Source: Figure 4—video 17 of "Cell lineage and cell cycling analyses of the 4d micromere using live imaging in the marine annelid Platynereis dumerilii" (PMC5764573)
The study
The authors film living embryos and larvae of a marine worm by confocal microscopy, following the descendants of one early embryonic cell, 4d, and their cell cycles.

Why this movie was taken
It extends the lineage recordings to later larval stages, to view the tissues of the right side of the trunk. A wild-type embryo was injected in the D quadrant with mRNA for HistoneH2A-mCherry (red, nuclei) and EGFP-caax (green, cell membranes); uninjected parts stay dark. The swimming larva was immobilised with DMSO and mounted in agarose. Left: fluorescence; right: the authors' colour-coded drawing of the same time point, with the key at the bottom (blues, ectoderm; red and magenta, mesoderm). Top: lateral view, a computed curved layer below the surface ectoderm, anterior upper right, posterior lower left. Middle: curved cross-section along depth. The clock gives calculated developmental time, hours post-fertilisation (18°C equivalent), 26.00 to 53.88, about 67 min per time point. No scale bar.

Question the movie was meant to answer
How do the shape and arrangement of the mesoderm and ectoderm on this side change over this period?

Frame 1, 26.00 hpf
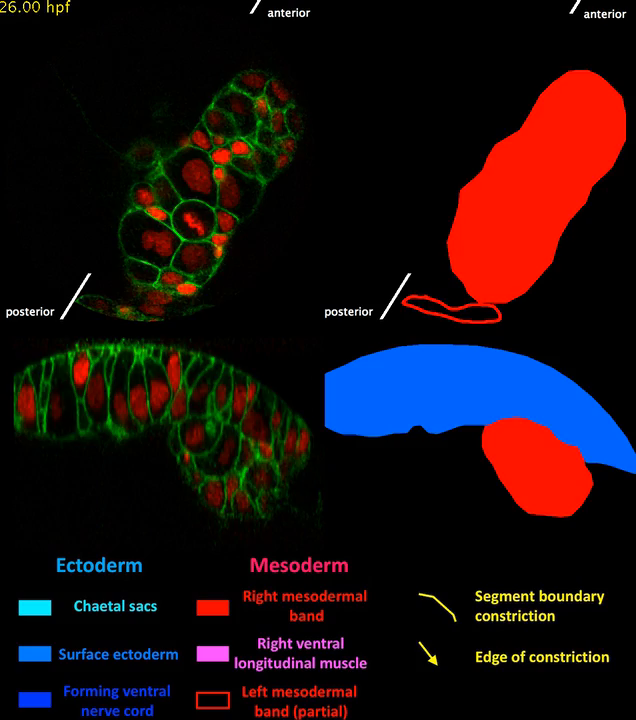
In this annelid trunk, two germ layers build the segments side by side. The 4d micromere divides into left and right mesodermal founders, which in earlier development bud off blast cells stem-cell fashion to make a pair of mesodermal bands. The ectoderm over them, mostly from the sister lineage 2d in other work, makes skin, ventral nerve cord and the sacs that secrete chaetae (bristles). D-quadrant injection labels both lineages, with EGFP-caax outlining cells and HistoneH2A-mCherry showing chromatin; the movie asks how the right band and its covering are reshaped as segments and muscle form.

At 26 hpf the right mesoderm is still one compact, solid band, with no constriction marked between segments and no muscle distinguished. It is actively proliferating: a large cell in its posterior half has rounded up with its chromosomes condensed into a plate, probably at metaphase. Cells are mostly small anteriorly and larger posteriorly, suggesting that anterior cells have divided more, though a single section cannot prove it. Small, bright, compact nuclei lie between the large cells and may belong to differently cycling cells. In cross-section, the band bulges inward beneath a continuous ectoderm of tall, columnar cells, where no chaetal sacs or nerve cord are yet marked.

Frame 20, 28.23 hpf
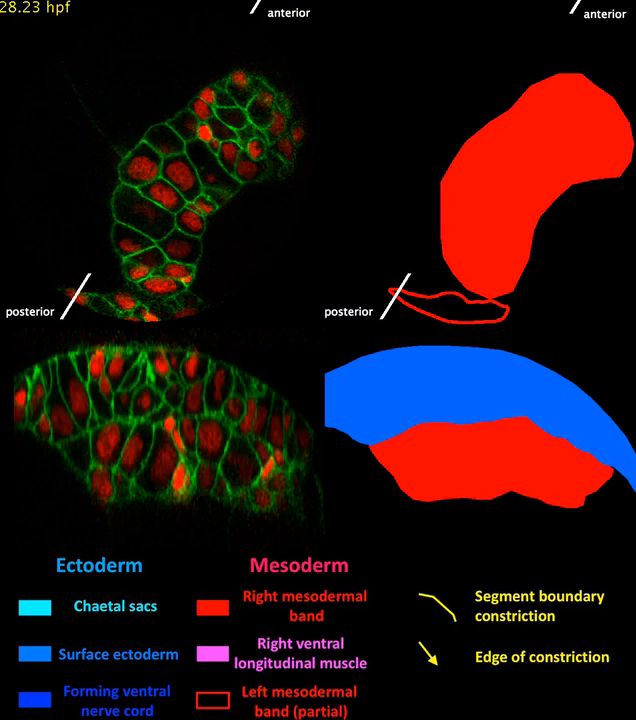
The right mesodermal band is remodelling from a fairly straight rod into a curved plate, but it has not yet split into segments. Its middle bows outward and its opposite edge becomes concave, while its greatest width in the lateral plane hardly changes. In the section, which runs front to back, mesoderm reaches under 2.2 times as much ectoderm as at 26 hpf without becoming thicker, so a compact bulge becomes a broad layer. Cell rearrangement and division probably both contribute. Bending through a fixed slice could also make the spread look larger, so this is not a measure of growth.

The metaphase cell has left mitosis: two neighbouring interphase nuclei occupy its region an hour later, probably its daughters. The size gradient persists, with small cells anteriorly and larger ones further back. A bright, slender nucleus now lies squeezed between large mesodermal cells, so the small compact cells are interspersed through the band's depth.

Some ectodermal cells converge toward the outer surface in a fan. Apical constriction before chaetal sac formation is one possible explanation, but no sac is marked yet.

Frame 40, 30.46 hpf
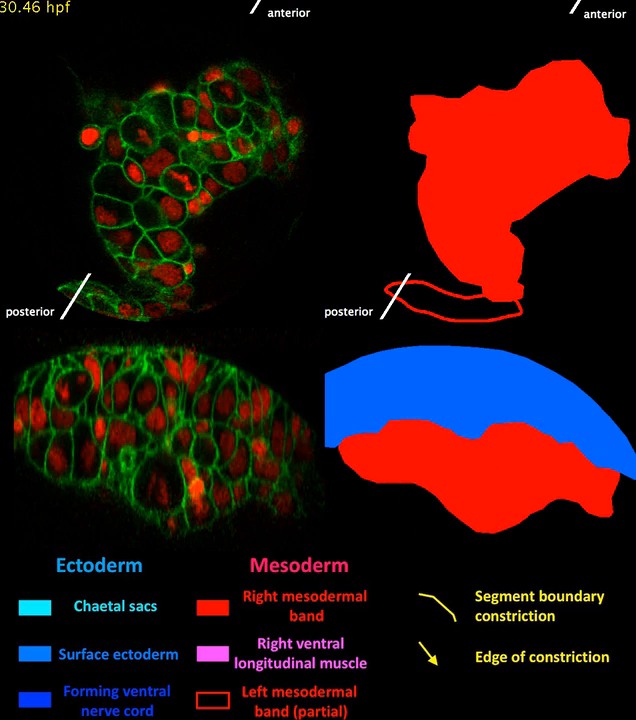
The right mesodermal band is spreading sideways into a sheet. A small shoulder on its convex edge, probably the dorsal side, broadens into a wide anterior flank within two time points, increasing the band's area in this plane by about a quarter, while the posterior end stays narrow beside the left band. Local widening without matching posterior widening suggests cells are rearranging or migrating outward, although cells entering the slice could add to it.

Division accompanies the spreading. Two large mesodermal cells have rounded up around condensed chromosomes, one mid-band and one in the new flank. The section shows a very large mitotic mesodermal cell, which partly accounts for the inward bulge there. An ectodermal cell near the outer surface has two separate chromatin masses and is probably in anaphase, as in other columnar epithelia, where nuclei move apically to divide.

The ectoderm now dips between two mesodermal lobes. This could foreshadow segment or chaetal sac formation, but mitotic swelling might also produce it, and no constriction is marked yet.

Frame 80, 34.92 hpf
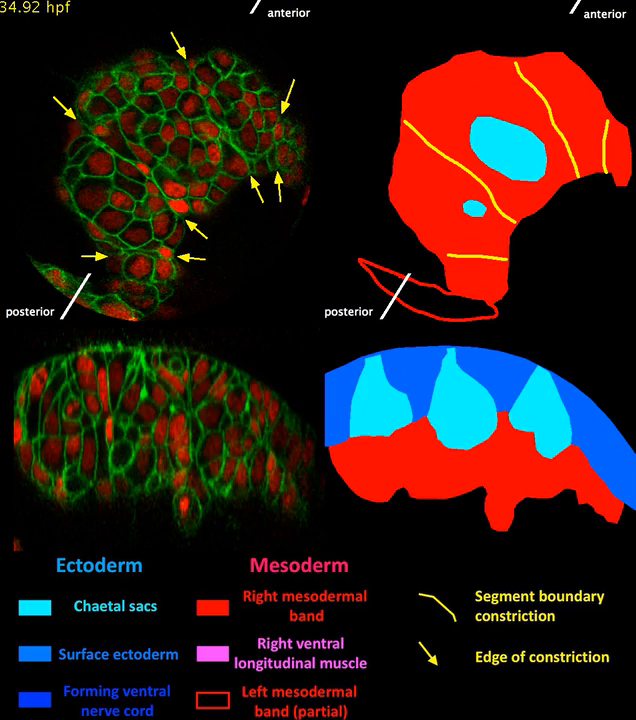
The right trunk is becoming segmented: ectodermal chaetal sacs push inward as the mesoderm divides into blocks. The section runs front to back and shows three flask-shaped sacs together by 31.6 hpf, probably one per future segment. They keep narrow necks at the surface, while the broad bases of the middle and anterior sacs deepen and indent the mesoderm and the posterior one mainly widens, consistent with apical constriction and invagination. This favours the earlier ectodermal dip being the nascent middle sac rather than mitotic swelling. From 33.8 hpf a small EGFP-caax focus lies inside the middle sac, possibly apical membrane gathering there.

Mesodermal constrictions are marked first anteriorly at 33.8 hpf, then two more posteriorly about an hour later, so the blocks become distinct from front to back. At the long oblique boundary, cell membranes align into a nearly continuous line beside slender nuclei, probably through boundary tension or selective adhesion. One sac base enters the lateral slice between two boundaries and enlarges as a second appears in the next block, suggesting the layers share a segmental pattern.

Several mesodermal cells divide together at 32.7 hpf: one in the flank, two along the ventral edge and an anaphase cell near the posterior end. By 34.9 hpf, smaller cells fill a broader flank, consistent with continued division plus spreading.

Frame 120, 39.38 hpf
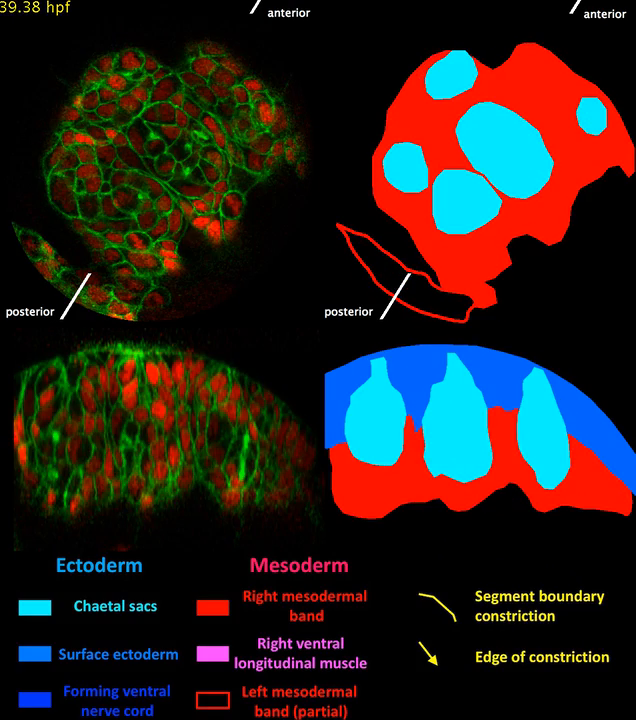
The chaetal sacs are growing inward through the mesoderm, which is being remoulded into a layer around them. In the section, the three ectodermal sacs deepen while keeping narrow necks. By 38.3 hpf mesoderm rises as a thick wall between the middle and anterior ones, so it is probably both displaced by the sacs and moving into the gaps.

More sacs reach the lateral plane: two at 34.9 hpf, then three, four and five by 38.3 hpf, including one in the anterior block. The two middle blocks each contain a large sac and a smaller one on the flank, fitting the dorsal and ventral sac pairs of *Platynereis* segments (PMC3027123). Their staggered appearance partly reflects when each base reaches this depth: the anterior sac seen in the section since 31.6 hpf has still not reached this plane. EGFP-caax foci become larger and more numerous within sacs, possibly apical membranes rich in the microvilli that mould chaetae in this species (PMC9889436); no bristle is resolved.

Boundary marks disappear by 38.3 hpf, but the large sacs remain separated by a thin mesodermal strip, so segmentation is probably retained. At 39.4 hpf the brightest HistoneH2A-mCherry nuclei of the mesoderm, scattered until now, have become concentrated at the ventral ends of the blocks, where they may be early muscle precursors. Two rounded cells with condensed chromatin lie nearby, so the ventral mesoderm is still dividing.

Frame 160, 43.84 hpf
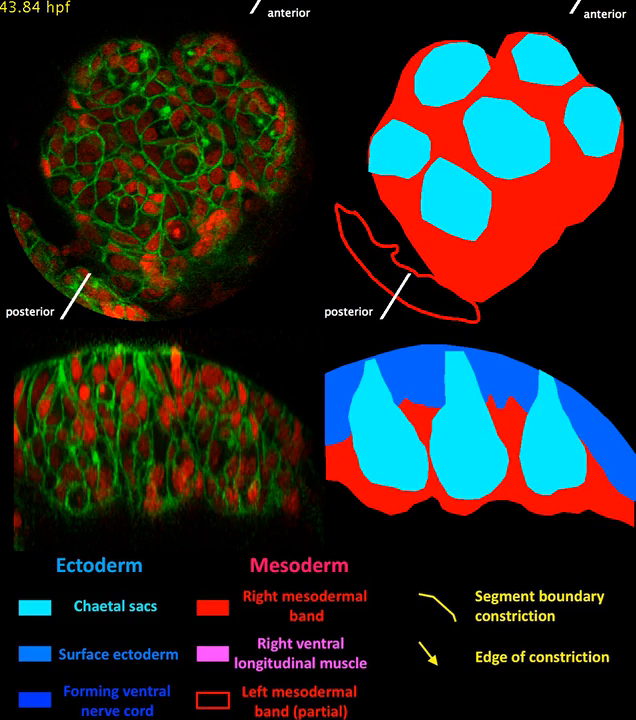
The right trunk now shows a repeated body plan: three segments, each with a pair of chaetal sacs enclosed by mesoderm. The sixth sac appears by 40.5 hpf, completing the anterior pair, and both anterior sacs enlarge until they match the posterior dorsal sac, though they stay about half the size of the middle ventral one. This strengthens the dorsal-ventral pair interpretation. The late sac was already present in the section, so its arrival here marks its base reaching this depth rather than a late start. In other larvae the three chaetal segments appear together, at about 40 hpf (PMC3027123).

In the section, the sac bases widen and push deeper, leaving mesoderm as a thin, scalloped layer beneath them and as walls between them whose outer tips project into the ectoderm. Mesoderm is probably being displaced and interleaved with the sacs. Its ragged posterior-ventral edge also fills out smoothly, where the strongly HistoneH2A-mCherry-labelled nuclei remain clustered and a rounded cell with compact, bright chromatin is probably dividing.

EGFP-caax foci now show in the anterior sacs in this plane too, suggesting similar apical differentiation. A large round cell at the posterior sac's base holds a faint bar of chromatin, so it is more likely dividing than a chaetoblast, the bristle-forming cell, though neither is certain.

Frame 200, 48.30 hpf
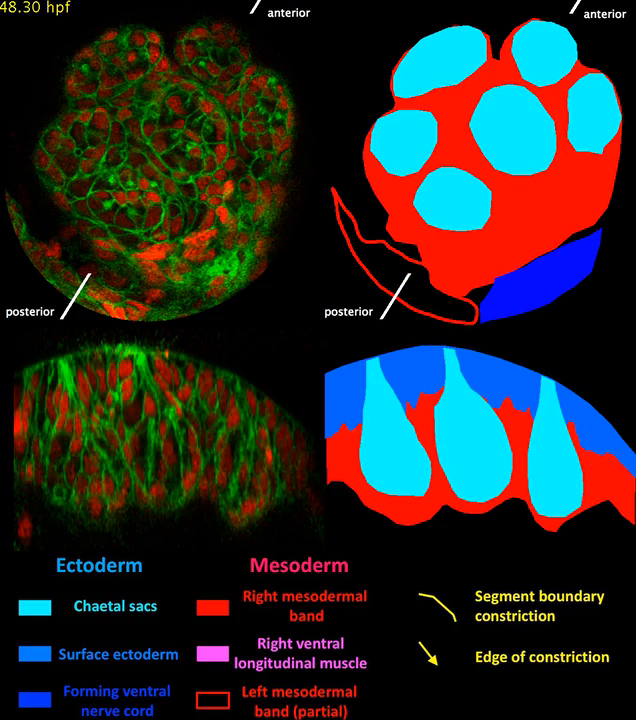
The trunk's nervous system is taking shape beside the segmented mesoderm. From 46.1 hpf the forming ventral nerve cord enters this plane along the mesoderm's posterior-ventral edge, its posterior end next to the left mesoderm, then occupies a longer strip. EGFP-caax is dense and fibrous there with few nuclei, as expected of packed axons (neuropil), though the cord may partly be shifting into this depth. Its position identifies the ventral side, supporting the earlier dorsal-ventral reading of the sac pairs.

The six sacs persist, and a cleft deepens between the two anteriormost dorsal sacs. In the section, the inner surface stays notched between sac bases, with the mesodermal cap under the anterior sac becoming very thin. Mesoderm lies along the outer sides of both end sacs as well as between them, so it probably wraps around each.

Slender cells now curve around the middle segment's ventral sac, while the bright nuclei clustered along the ventral edge since 39.4 hpf are now clearly elongated beside the cord. Both could be muscle precursors, but no muscle is marked yet. Division has not stopped: at 46.1 hpf a large rounded cell beside the posterior ventral sac carries a metaphase plate.

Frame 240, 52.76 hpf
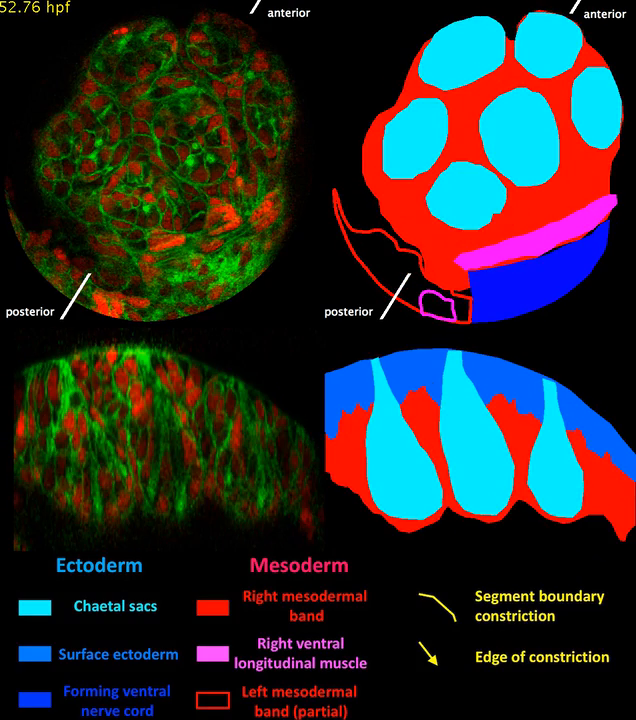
The right mesoderm's muscle becomes recognisable: a ventral longitudinal muscle is marked from 49.4 hpf, running front to back between the sac-bearing mesoderm and the nerve cord. Elongated cells with bright, aligned nuclei and near-parallel membranes lie there, supporting the earlier suggestion that the bright nuclei near the cord were muscle precursors. Its formation probably began earlier, because in other larvae these muscles already stain for filamentous actin at about 32 hpf (PMC3027123), and nothing in this movie reports contractile filaments. The strong HistoneH2A-mCherry could mean these cells stopped dividing early and diluted the label less, but that is a guess. A left counterpart is outlined at the same time, so muscles flank the cord on both sides. No contraction can be judged here.

The fibrous, EGFP-caax-rich cord region broadens, gaining about a third in area since 48.3 hpf and staying next to the left mesoderm, through axon growth, movement into this plane, or both.

In the section, the posterior and middle sac bases push deeper and almost touch, leaving the mesoderm between them as a wedge that is thin deep down and broader toward the skin. At 50.5 hpf cells with condensed chromatin lie within the middle ventral sac and near the posterior sacs, so division continues during differentiation. The anterior cleft between dorsal sacs is shallower by 52.8 hpf, so its earlier deepening was not lasting separation.

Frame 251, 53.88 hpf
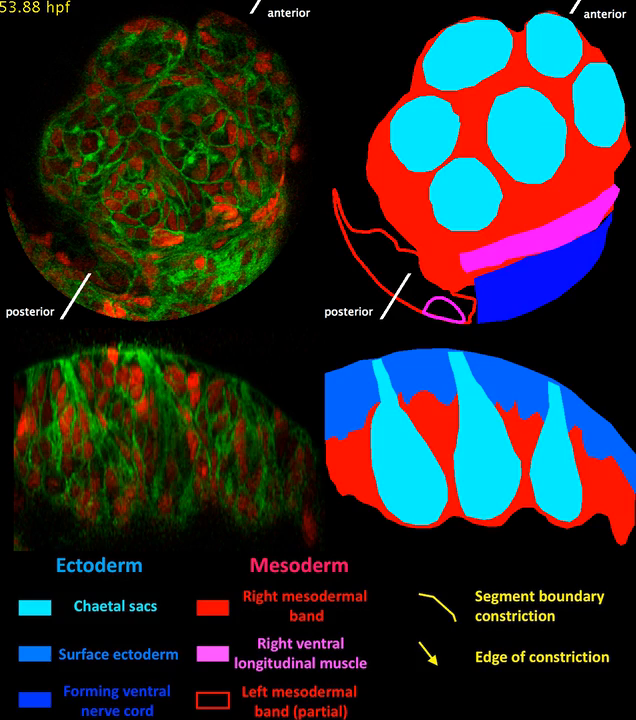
The right trunk's tissue plan holds steady over this last hour: six chaetal sacs in three dorsal-ventral pairs, mesoderm filling the spaces between them, and the ventral longitudinal muscle lying between that mesoderm and the nerve cord. Small shifts in tissue outlines are no evidence of new growth or movement.

Differentiation probably continues inside this framework. In the posterior ventral sac, cells now surround a small EGFP-caax ring, and bright membrane also gathers centrally in its dorsal partner. Both fit cells arranged around an apical surface or a forming bristle in cross-section, but no chaeta is resolved. Slender mesodermal cells with near-parallel membranes run between the posterior and middle ventral sacs. They could be precursors of muscles that move the bristles, though only the longitudinal muscle is marked.

Over the whole recording, a solid band has become a segmented mesodermal framework around ectodermal sacs, probably through combined division, rearrangement and invagination.

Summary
Mesoderm and ectoderm build the right trunk together: the mesodermal band supplies segmental tissue and muscle, while ectoderm folds into it to form chaetal sacs. At 26 hpf the band is a compact, dividing rod beneath columnar ectoderm. By 30.5 hpf it has spread into a sheet with a broad anterior flank, and several of its cells are in mitosis. Three ectodermal sacs, from posterior to anterior, are marked together from 31.6 hpf, and mesodermal segment constrictions follow at 33.8 hpf, first anteriorly and then posteriorly. The sacs deepen while keeping narrow necks, probably displacing mesoderm into the walls between them. Five reach the lateral plane by 38.3 hpf and six by 40.5 hpf, giving three segments with probable dorsal-ventral pairs. Strongly HistoneH2A-mCherry-labelled nuclei gather along the ventral mesoderm by 39.4 hpf. The forming nerve cord enters the plane beside them at 46.1 hpf, and the ventral longitudinal muscle is marked there from 49.4 hpf, although in other larvae this muscle already stains at about 32 hpf (PMC3027123). Dividing cells are still seen at 50.5 hpf. By 53.88 hpf thin mesoderm lines and separates the sacs.

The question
The mesoderm changes from a solid rod (26.00 hpf) to a widened sheet (30.46), then to constricted blocks (33.8–34.9), and finally to a framework around six sacs with a ventral muscle (39.38–53.88). The ectoderm changes from a continuous columnar layer to a surface layer bearing deep, flask-shaped sacs, with the forming cord along the ventral side. The movie answers the question clearly for tissue arrangement, because the lateral view and the front-to-back section agree. It answers only partly how the changes happen: fixed slices can mix movement into the plane with growth, tissue identities rest on the authors' outlines, and cells were not tracked between these hourly frames.

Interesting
1. The three sacs in the front-to-back section are marked at the same time point, yet the mesodermal constrictions are marked front to back. The anterior dorsal sac reaches the lateral plane only at 40.5 hpf, about nine hours after it is visible in the section, so its lateness there reflects depth rather than a late start. The two layers may segment on different timetables. Confidence is moderate for the depth explanation and low for the timetables, since the constrictions could also be hidden by depth. Reconstructing sacs and boundaries through full depth, with segment marker genes, would test it.

2. Small cells with compact, bright HistoneH2A-mCherry nuclei lie among large mesodermal cells at 26–30 hpf, and from 39.4 hpf the brightest nuclei lie mainly along the ventral edge where the muscle is later marked. Early cell-cycle exit, with less label dilution, could link them. The two populations are visible, but the link is a guess. Photoconverting early bright cells, tracking them and adding EdU would test it.

3. EGFP-caax foci appear inside the middle sac from 33.8 hpf and in several sacs by 40.5 hpf, and small rings appear later, including one in the posterior ventral sac at 53.88. They could be apical membranes around forming chaetae, which in other larvae are visible inside the trunk from 40 hpf (PMC3027123). Confidence is moderate for apical membrane and low for chaetae. Actin and chitin staining, or electron microscopy, would tell.

